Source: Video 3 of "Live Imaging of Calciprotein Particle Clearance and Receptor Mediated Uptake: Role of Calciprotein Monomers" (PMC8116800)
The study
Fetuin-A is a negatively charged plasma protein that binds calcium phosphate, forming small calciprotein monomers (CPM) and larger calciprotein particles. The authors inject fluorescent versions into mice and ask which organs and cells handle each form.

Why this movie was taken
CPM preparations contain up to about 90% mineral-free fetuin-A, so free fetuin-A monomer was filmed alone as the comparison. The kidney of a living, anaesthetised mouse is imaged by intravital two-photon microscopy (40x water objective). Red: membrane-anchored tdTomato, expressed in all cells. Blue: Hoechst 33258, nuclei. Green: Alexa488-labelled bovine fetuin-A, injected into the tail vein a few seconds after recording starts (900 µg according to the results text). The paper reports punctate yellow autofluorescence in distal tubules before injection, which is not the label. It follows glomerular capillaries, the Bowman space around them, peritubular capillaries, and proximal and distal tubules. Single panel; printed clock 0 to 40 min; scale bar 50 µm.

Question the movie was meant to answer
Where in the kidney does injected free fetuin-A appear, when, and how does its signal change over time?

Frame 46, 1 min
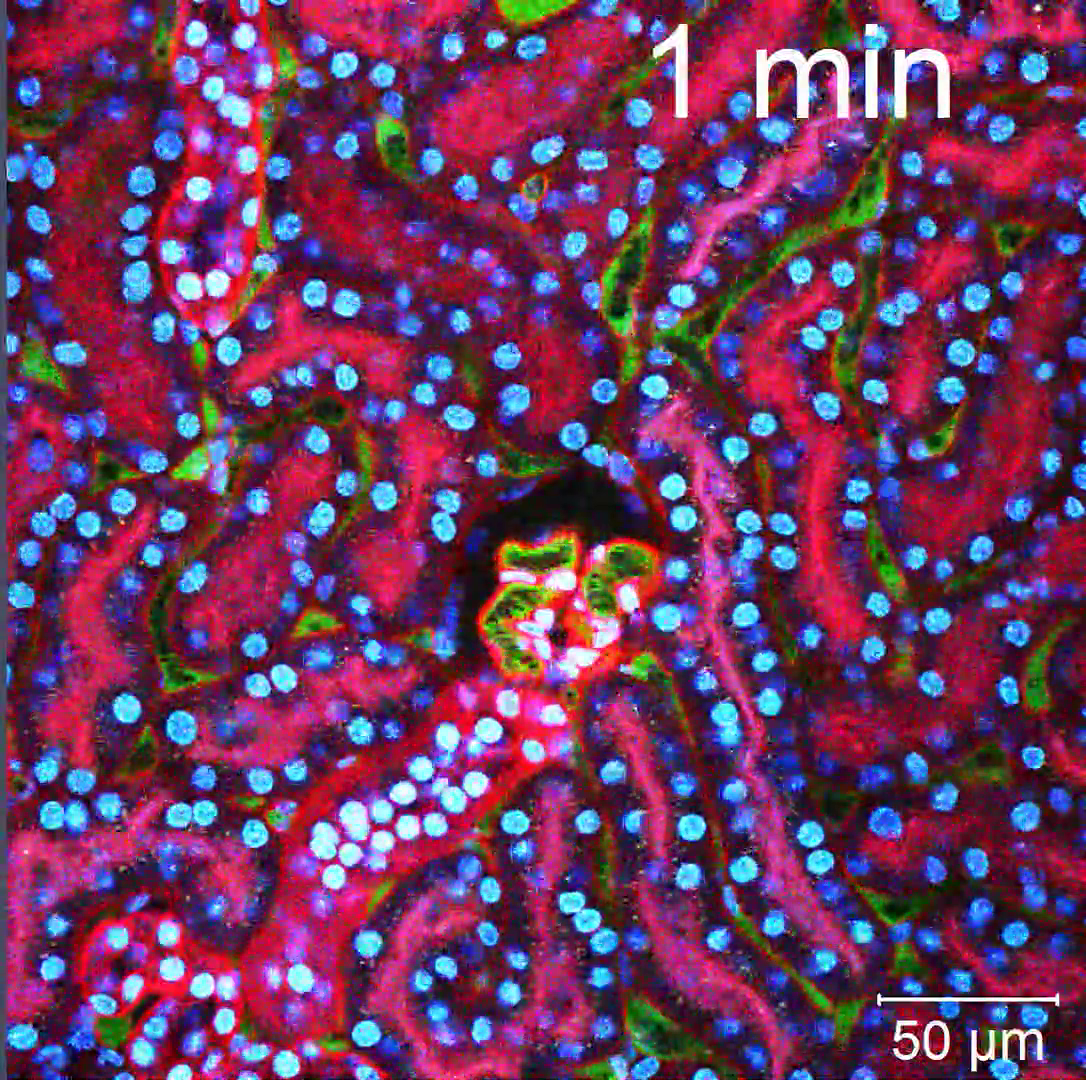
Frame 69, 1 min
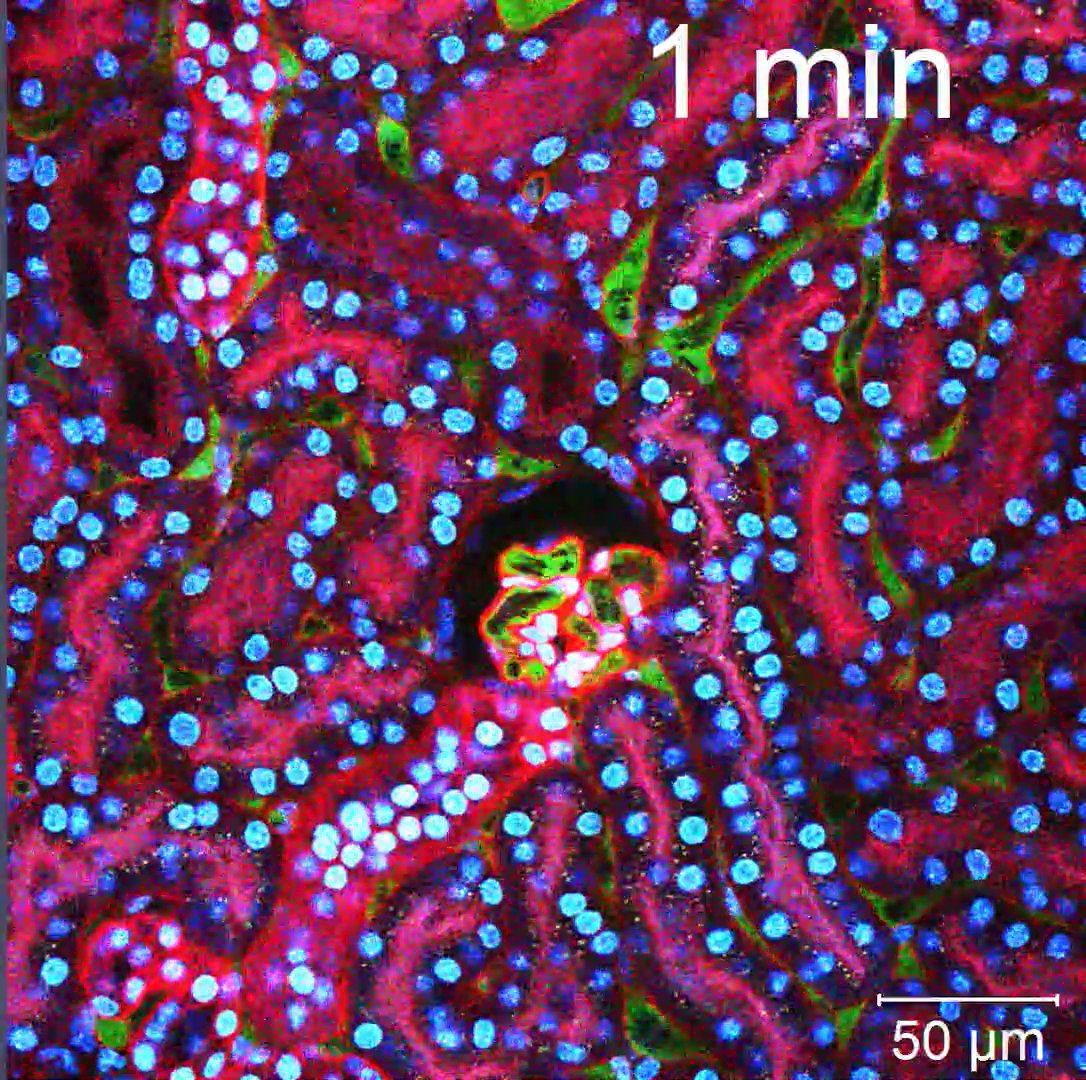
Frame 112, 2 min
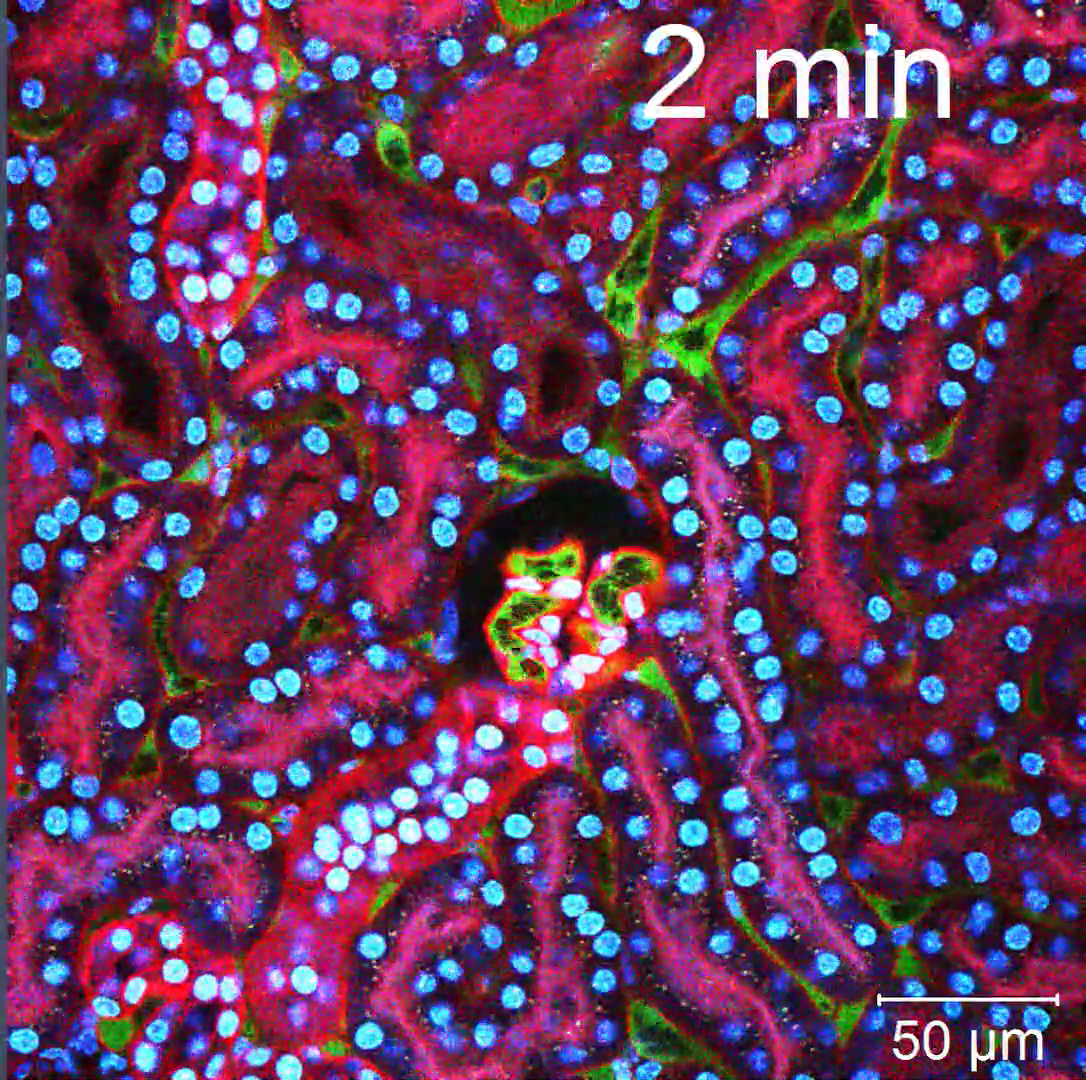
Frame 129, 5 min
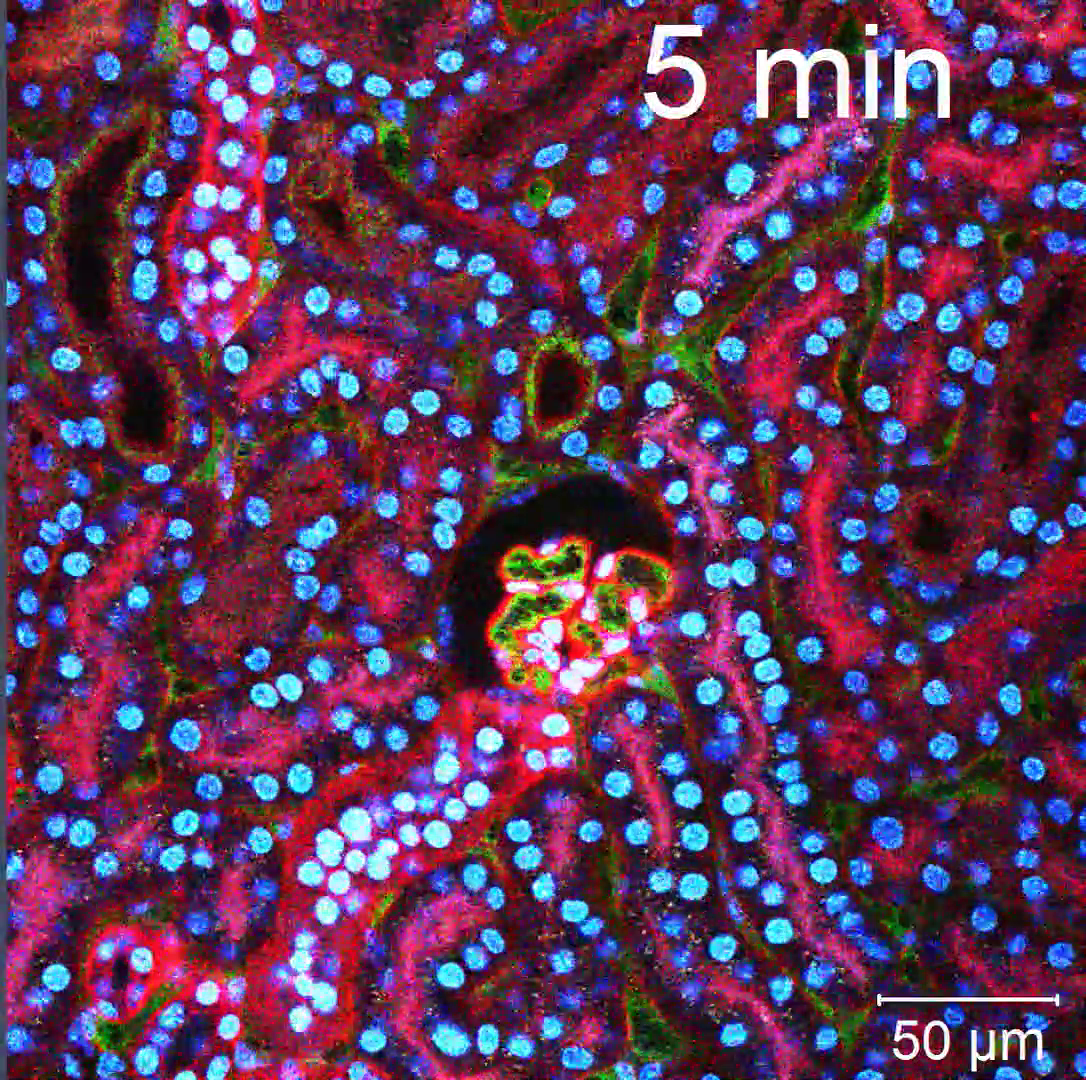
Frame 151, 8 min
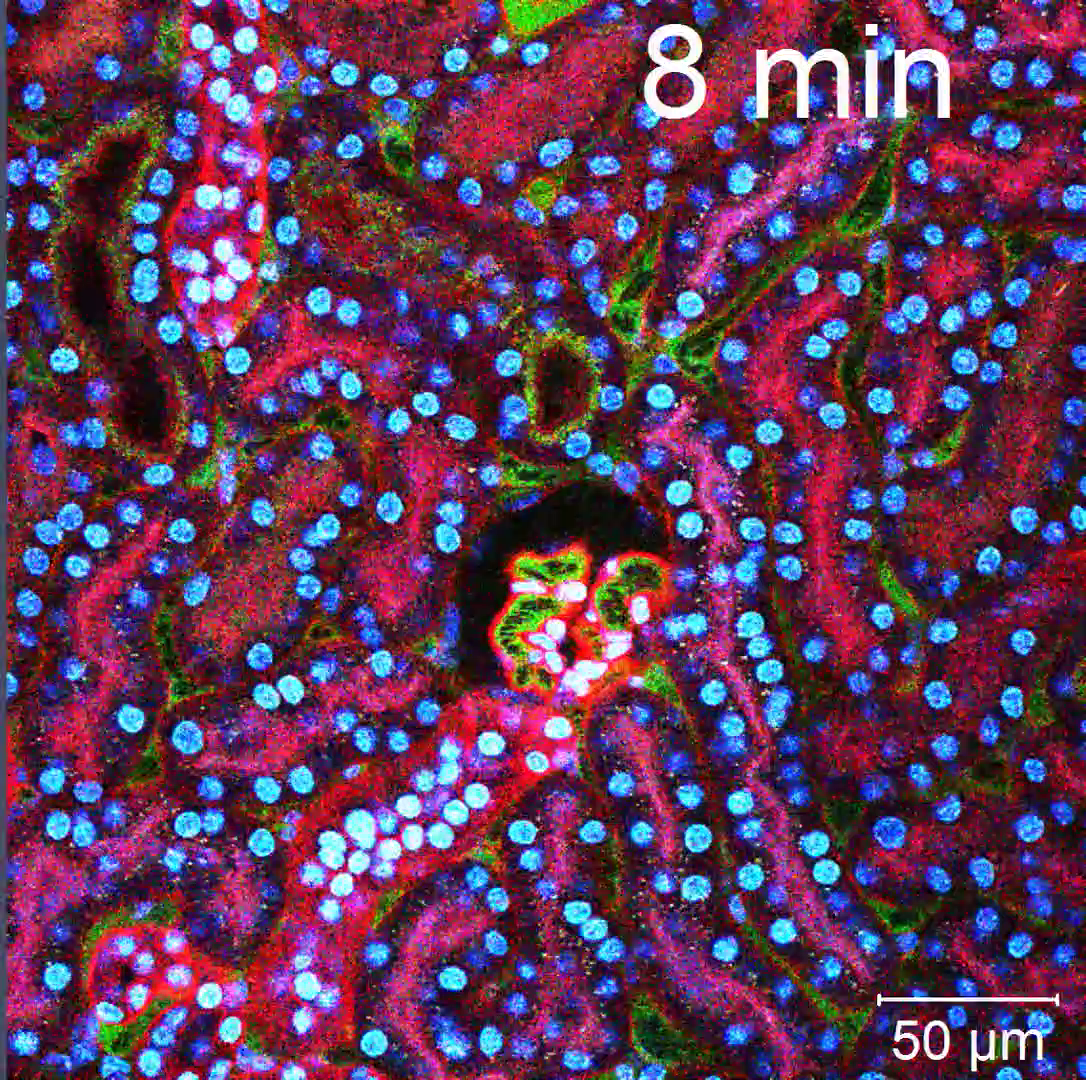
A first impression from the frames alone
Proximal lumens open in sequence after injection and close again on different schedules. Seen: dark lumens part the tdTomato-rich brush border from about 45 s. Right-edge tubules refill by about 8 min, whereas the upper-left tubule and the one above the glomerulus fill mainly between 22 and 39 min, partly at matched section depth. Inference: the kidney may have begun with low filtration or collapsed lumens, with injected volume transiently restoring flow. The slower closure in early segments could reflect their position near the pressure source, slowly falling filtration, or protein load in the cells. The background does not mention a change in tubule diameter.

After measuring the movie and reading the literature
Some closed kidney tubules open after injection
After a labelled protein is injected, some kidney tubules that look shut open within about 30 to 75 seconds of the label's arrival and later close again; this is seen in all three kidney movies, but what triggers it was not tested.

What cannot be tested comes first: there is no vehicle injection, blood pressure, depth stack or flow measurement, so the trigger is not shown. The event is also not general: of 79 lumen-like spots in the main movie 18 open and 61 do not, and one of the 18 is probably the printed clock.

At the other 17 sites, in about eight tubule stretches, the change is plain. Before injection the red brush border fills the tubule. Label enters the glomerulus at 13-17 s. The upper-left tubule opens at 45-51 s, the one above the glomerulus at 55 s, the winding one at 66 s, right-edge and left-middle ones at 79-90 s, and edge sites at 131-171 s. Measured gaps reach 10-14 um while a neighbouring tubule stays below 3 um. Nuclei in a control region hardly move across the first opening, and several openings fall between field-wide jumps, so depth is unlikely to explain it. Whole-tubule widening is clear in only one of four tubules.

At 8 of 17 sites a brief pulse of green label appears as the lumen opens. This suggests new filtrate at those sites. Nine sites, including the first tubule to open, show no clear pulse, and none of five sites in movie 2 does.

Closing is uneven: six sites in two stretches refill at 24-30 min, the other eleven at 6-8 min. The winding tubule gives 7 or 22 min depending on the spot, and a jump at frame 253 blurs late times. The late closers also later load heavily with fetuin-A. That suggests early proximal position, but equally allows the protein load to matter.

Both other movies show opening. Movie 2: five of five loop sites at 51-57 s, closing at about 9 min, with the one stretch beside the glomerulus closing at about 15 min. Movie 1: two tubules and one glomerular crescent, with closure spoiled by drift.

The best explanation is low starting filtration briefly raised by a bolus of up to 200 ul, about 65%. Opening soon after injection is seen; filtration, pressure and volume as the cause are inferred.

The paper's stills contain the open lumens but the passages read do not mention them; all five supplementary images were viewed and none shows this experiment. The nearest paper opened, PMC9192459, times a filtered pulse along a tubule without reporting opening. What is new is a modest case: tracer injection may itself disturb the flow being measured.

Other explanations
Section depth or tissue shift as the whole cause, 5-10%: for it, field-wide jumps at frames 45, 86 and 253 and drift up to 4.6 um; against it, staggered onsets between jumps, stable controls, green pulses at 8 of 17 sites, and recurrence in three movies. It does affect late closure times.
Protein load or endocytosis slowing closure, 20% as contributor: load and late closure go together here and cannot be separated; it does not explain opening, which precedes visible uptake.
Action of label, vehicle or calcium on vessels or reabsorption, 10-15%: opening occurs with free fetuin-A and with CPM, but both contain fetuin-A; no vehicle.
Laser or start of recording, 5-10%: recording start precedes injection by seconds. Closure in movies 2 and 3 follows the change to 10 s frames; one movie-1 tubule refills during 1 s imaging.
Chance recovery from low blood pressure, 5%: would have to fall in the first minute or so in three recordings.

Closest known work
Nearest opened: PMC9192459, filtered-dye bolus timed along early proximal tubule to give single-nephron filtration; same pulse idea, small boluses (10-30 ul), tubule diameter averaged; passages read do not describe closed lumens opening.
PMC8210690 (opened): same principle in mouse with 3D tubule volume; no patency change in passages read.
PMC9525345 (opened): related mouse kidney imaging; separates tubules with early and late label arrival in the lumen, not opening.
PMC11579514 (opened) and PMC8988037 (opened): lumen label and a review mentioning open S1 segments; no bolus-triggered opening in passages read.
What is left as new: the timed opening and uneven closing of some lumens after a tracer bolus, in three movies. From established knowledge, not tested here: proximal lumens collapse when filtration stops and open when it resumes.

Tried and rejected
General opening of proximal tubules: not supported, 18 of 79 lumen-like sites (17 without a clock artefact). Green pulse everywhere: 8 of 17 sites, and 0 of 5 in movie 2. Swelling of the whole tubule: clear in 1 of 4 (earlier scripts in checks failed from an indexing error). Depth change as the whole cause. Frame-rate change as the only cause of closure (movie 1). Near-glomerulus opening time in movie 2 not usable. Checks failed or returned nothing. Searches found no report of bolus-triggered opening, within openly licensed titles and abstracts only.

